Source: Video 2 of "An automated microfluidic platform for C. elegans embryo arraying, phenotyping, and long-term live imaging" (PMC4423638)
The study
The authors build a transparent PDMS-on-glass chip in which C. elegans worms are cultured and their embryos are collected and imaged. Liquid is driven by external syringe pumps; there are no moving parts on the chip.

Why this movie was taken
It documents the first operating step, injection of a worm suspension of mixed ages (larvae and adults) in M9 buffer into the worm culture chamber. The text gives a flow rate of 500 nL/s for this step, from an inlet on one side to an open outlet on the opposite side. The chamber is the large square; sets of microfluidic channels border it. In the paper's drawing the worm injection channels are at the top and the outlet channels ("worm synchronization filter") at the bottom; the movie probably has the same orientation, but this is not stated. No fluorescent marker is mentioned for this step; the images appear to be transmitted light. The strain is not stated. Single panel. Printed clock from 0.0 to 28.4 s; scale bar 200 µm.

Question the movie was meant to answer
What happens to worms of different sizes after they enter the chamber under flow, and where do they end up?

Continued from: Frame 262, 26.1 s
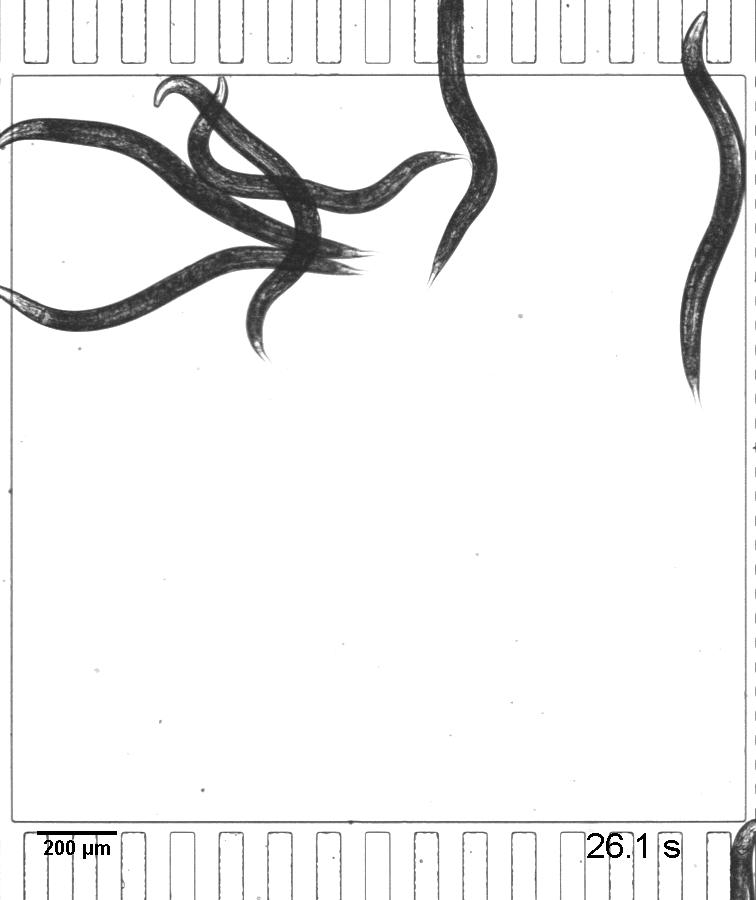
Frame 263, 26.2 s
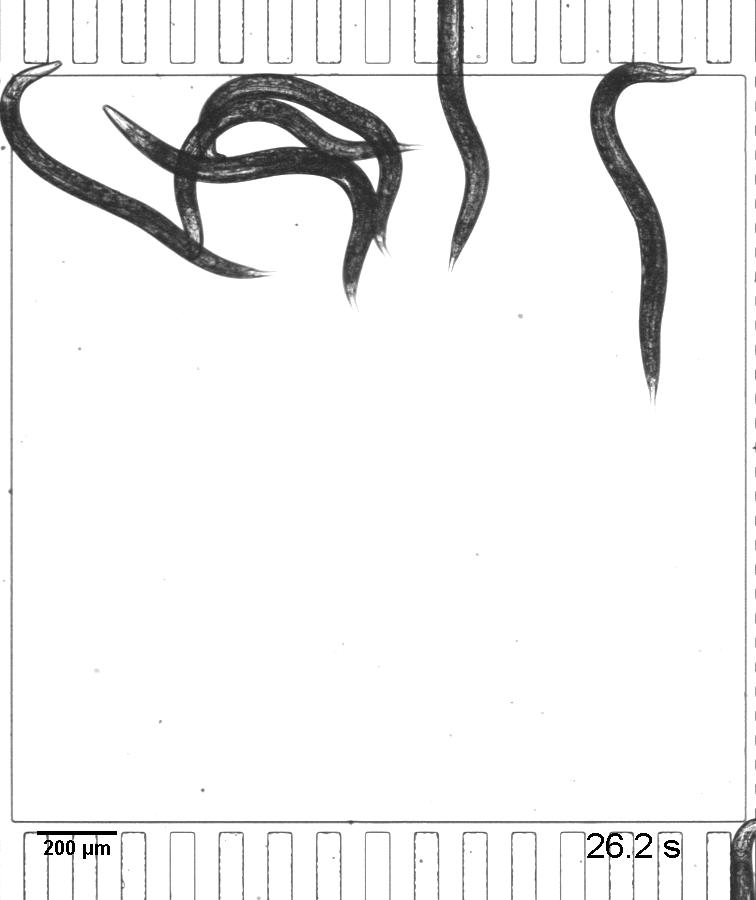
The far row is still holding up the six adults, and for this moment the more deeply threaded one stays captured while a shallow hold is lost. The adult by the corner, with only its head in a gap at 26.1 s, has lost that hold by 26.2 s and lies bent sideways along the row. Its tail stays about as far from the exits, so its front half buckled out rather than the whole body being washed back. Its neighbour, probably about half inside its gap, stays in and draws in slightly; better-threaded adults have slipped out before, so this may not last. The neighbour's stability argues against a chamber-wide flow reversal and favours local drag, contact or bending, perhaps part of a swimming stroke.

The other four remain outside the gaps. One of the heads that faced the side wall has probably swung round to the row, a chance to enter. Another adult is now folded into an arch against the mouths, with its head and tail both pointing back into the chamber, a posture that cannot thread in until it opens. The near-row corner body remains folded.

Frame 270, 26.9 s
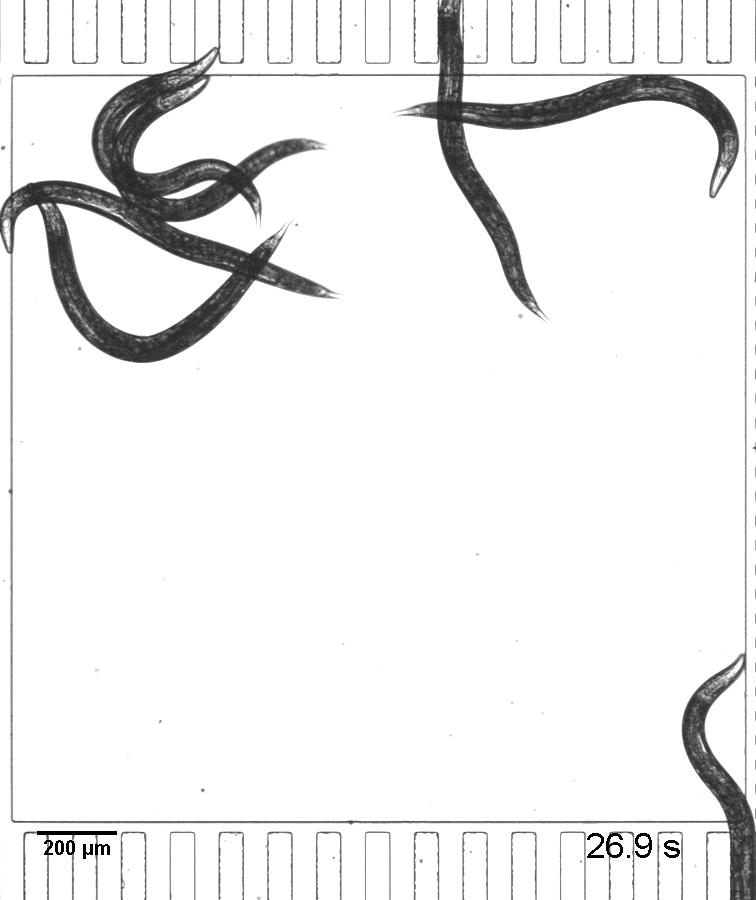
The adults remain recirculating at the far row, while the long-delayed animal at the near-row corner is finally entering the chamber. Six adults remain at the exits, with none clearly lost. By 26.3–26.4 s up to three have part of their body in gaps, yet the corner one has come out by 26.8 s. The mid-row adult slips back until its pale head shows at 26.5–26.6 s, then draws in again. Even a partly swallowed adult is thus not committed, perhaps because drag through each gap changes as neighbours plug or free the others. Another adult coils into a ring at 26.4 s, a posture that cannot thread.

The near-row body, folded at 26.2 s, is probably the animal that now opens and extends head first, about 0.4 mm into the chamber by 26.9 s. Its folding may have caused the delay. With its rear confined, its head swings from curled inward to the side wall in about 0.2 s, compatible with active swimming strokes, though flow could assist.

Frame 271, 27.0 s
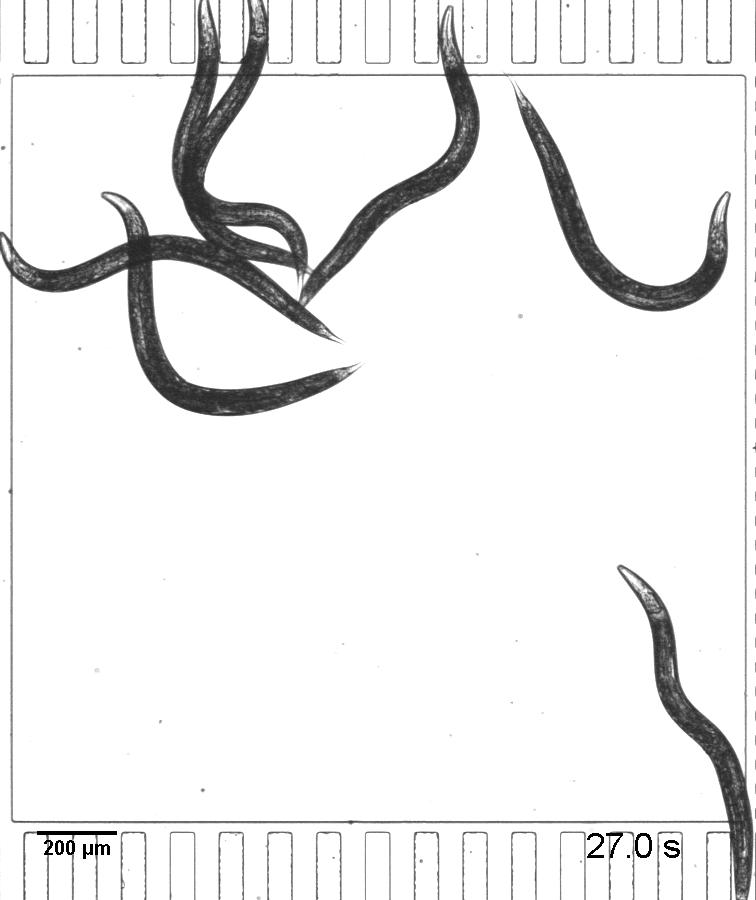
The six adults at the far row are straightening and re-bending rather than leaving. Two adults lying against each other have unbent their front halves, and each pale head is now about 0.2 mm inside its own gap. Their tails have moved away from the row, so this is mostly opening of a hook rather than whole-body transport. Drag into the gaps, elastic recoil and muscle could all contribute.

The mid-row adult slips back until its head shows, while its tail swings about 0.6 mm sideways, so a held head can act as a pivot. Another adult changes from an arch against the mouths to a U bowed into the chamber. Such a bend reversal fits a swimming stroke, but 0.1 s is fast for one half-beat, so flow or contact probably assists. The two nearest the side wall also drift away from the exits.

The near-row animal keeps entering as its head swings inward, so these backward shifts probably do not reflect a chamber-wide flow reversal.

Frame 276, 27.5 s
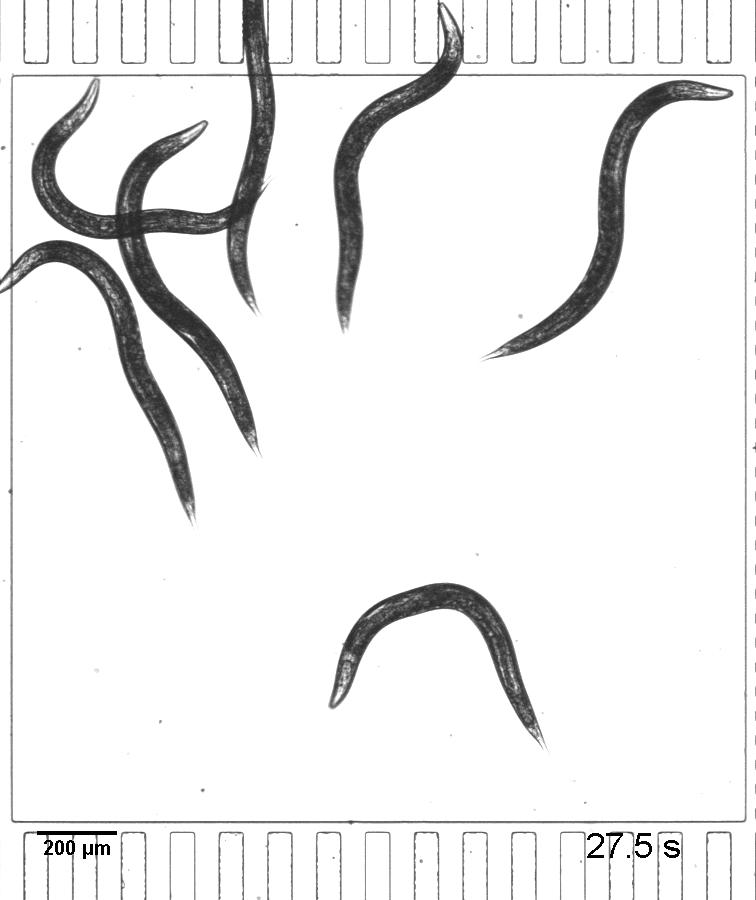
The seven adults now look more like swimmers than cargo, because M9 flow through the chamber has probably weakened. The near-row animal frees its tail between 27.1 and 27.2 s, but then drifts mainly sideways at 1–2 mm/s and gains little ground toward the exits; the newcomer at 25.3 s covered 0.6 mm in 0.1 s. A passive speck beside the near row also drifts sideways, at about 1 mm/s, with hardly any motion toward the far row, so the remaining flow here runs across the chamber and accounts for much of the worm's drift. Unrestrained, the worm curls its head, extends, and by 27.5 s bends into a C, consistent with muscle-driven swimming.

At the far row, the adult with its head held in a gap flings its tail from side to side twice in about 0.5 s. Alternating bending is likely, though this is faster than the usual roughly 2 Hz. Another adult threads in by 27.1 s but goes little deeper, while its neighbour's head comes out. Four others lie free, several well back from the exits, as expected when drag no longer presses them against the row.

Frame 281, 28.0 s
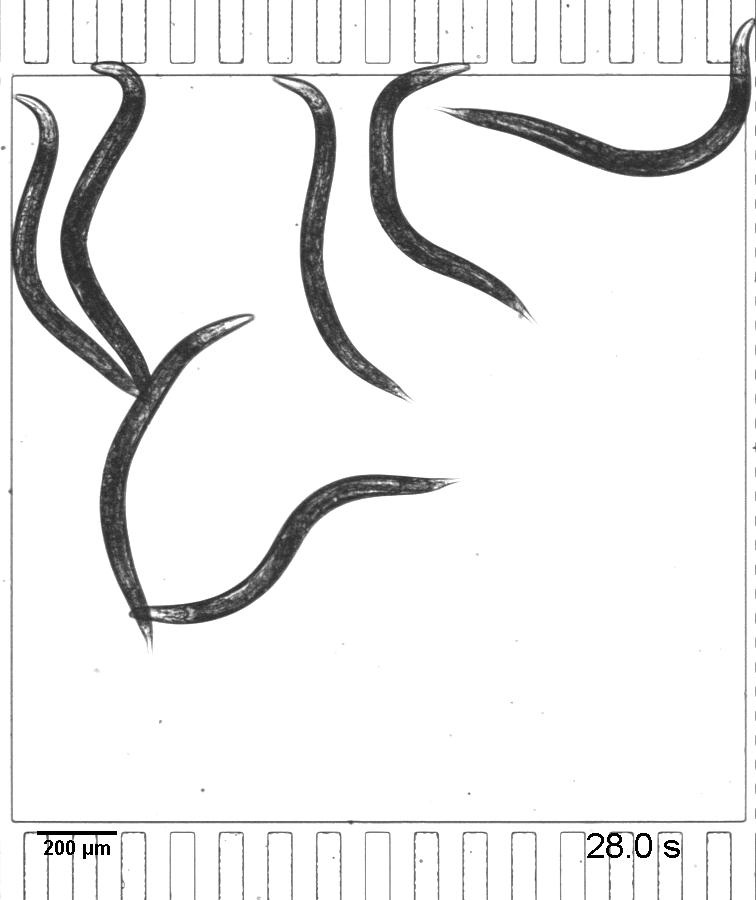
The seven adults are now bending actively and leaving no faster for it, supporting the inference that M9 flow toward the exits has weakened. The lone mid-chamber animal gives the cleanest evidence of muscle: it touches nothing until 28.0 s, yet its front half curls one way at 27.6 s, the other at 27.7 s and back by 27.8 s, as expected when opposite body-wall muscles alternate. It travels head first, mostly across the chamber, at nearly 1 mm/s. A passive speck by the near row moves the same way at about 0.6 mm/s and slows, so residual flow probably supplies much of that travel.

Uniform drift does not explain the fast beat. In this chip before washing flow starts (the paper's Video 3), a free adult takes nearly 1 s per bend cycle. The printed clock here may therefore understate elapsed time, and earlier speeds would then be overestimates; local shear could also contribute.

At the far row, the deeply threaded adult is out by 27.6 s. Its neighbour draws in by 27.7 s, then backs out by 28.0 s, leaving only the far corner adult's head clearly in a gap. Weakened drag probably lets their strokes pull them free. Most heads still face the row, so another flow pulse could recapture them.

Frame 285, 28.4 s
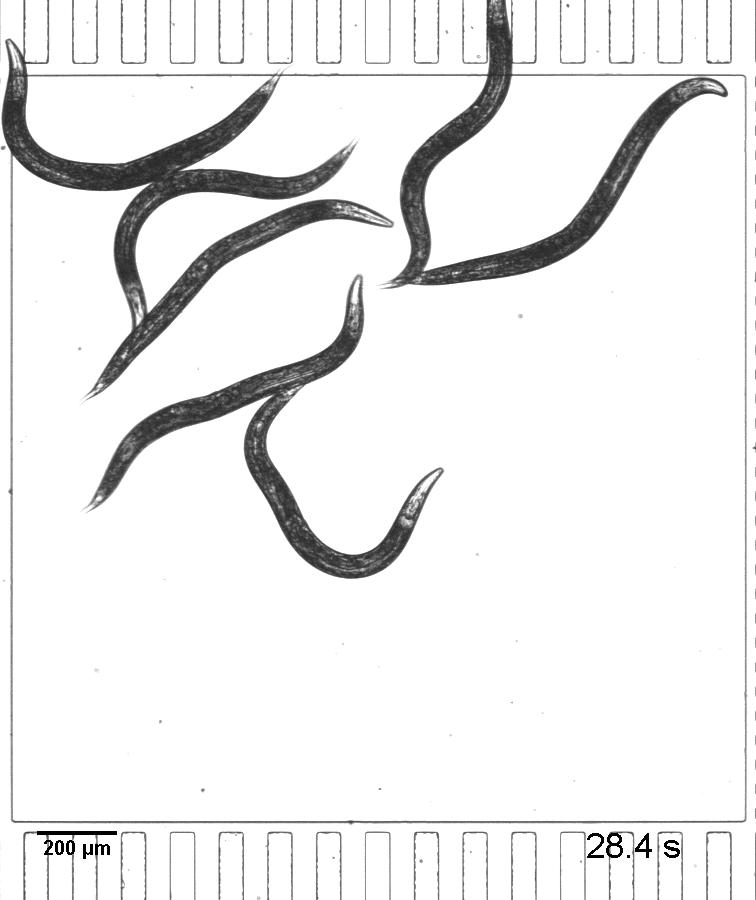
The seven adults end the movie swimming in the chamber, with none visibly lost. The lower mid-chamber worm makes a deep turn away from the row: its head swings from one side of its tail to the other by 28.2 s, its body curls nearly into a ring by 28.3 s, and it opens into a J by 28.4 s. Contracting one side's body-wall muscles while relaxing the other would do this. The head moves about 0.5 mm in 0.1 s, which seems too fast for muscle alone and again makes me doubt the clock or suspect residual flow.

One adult retreats about 0.5 mm from the exits between 28.1 and 28.2 s. Another threads a gap, slips back until its head shows at 28.3 s, then re-enters, so capture remains reversible.

Overall, larvae were swept through within a second, while thick adults were held at the far row by their width, length and bending. Several adults passed from view before about 20.8 s, so the row is not an absolute barrier. After that none is clearly lost, and one that had disappeared into a channel came back; the five then present and two later arrivals make these seven. What happens when flow resumes is not shown.

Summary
Mixed-age worms enter with flowing M9 from the row by the scale bar, and body size and posture determine how long each stays. L1s cross in a few tenths of a second at up to about 10 mm/s by the printed clock, far faster than swimming. Worms about 30–45 µm thick drape across the far mouths for about 0.5–3.5 s, then pass. From 8.8 s adults as thick as a gap (60–70 µm) arrive; they thread in and slip back repeatedly, and by 17.8 s about six crowd the row. A few adults pass from view, the last by 20.8 s. After that none is clearly lost: one emerges tail first from a channel at 23.7–24.0 s, a thick adult threaded in the corner is out again at 24.9 s, a newcomer arrives at 25.3 s, and an animal long folded at the near-row corner is free by 27.2 s. Thereafter the seven adults behave more like swimmers than cargo, probably because flow toward the exits has weakened. All seven remain in view at 28.4 s.

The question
The movie answers it largely. Small larvae cross and disappear at the far row within a second (0.0–0.5, 6.6–7.3, 19.0–19.9 s). Intermediate worms are delayed about 0.5–3.5 s; one about 0.65 mm long waits from 21.5 to 22.2 s. Adults about 1.0–1.2 mm long collect at the far row (19.0, 25.3 s), and seven are still in the chamber at 28.4 s. This fits a filter that favours adults, but not an absolute one: several adults vanished into the gaps before 20.8 s. Final destinations lie out of view, and a vanished adult can return. Every crossing seen under strong flow runs from the scale-bar row to the opposite row, so that row is probably the outlet filter and the view opposite to the presumed orientation.

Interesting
First, adult capture depends on posture as well as thickness, and threaded worms slip back from 9.4 s onward. Mesh filters likewise retain some worms narrower than the openings and pass some wider ones (PMC9910635). Active bending may add to this by letting worms resist drag. I am confident of the reversals, less so of their cause. Comparing live with levamisole-paralysed adults at fixed flow, with tracer beads, would separate muscle from hydrodynamics, though levamisole also contracts the body.

Second, the mid-chamber worm reverses its bend within 0.1 s (27.6–27.8 s), whereas a free adult in the paper's Video 3 takes nearly 1 s per cycle before flow starts. L1 speeds also look high: 500 nL/s through a chamber 1.84 mm wide and at least about 65 µm deep, if adults lie in it uncompressed, gives at most about 4 mm/s on average and 6 mm/s at mid-depth. The clock may understate elapsed time; pulsing flow or an escape-like response are alternatives. Timestamped high-speed imaging would test this.

Third, the large worms differ in age: early ones are about 0.82–0.85 mm by 40–43 µm, probably L4 or young adult, while the retained ones reach 1.2 mm by 65–70 µm. No clear row of eggs is visible, so how many are gravid is uncertain at this resolution. Higher-magnification imaging would settle it, and egg-filled worms could be tested for slower passage.

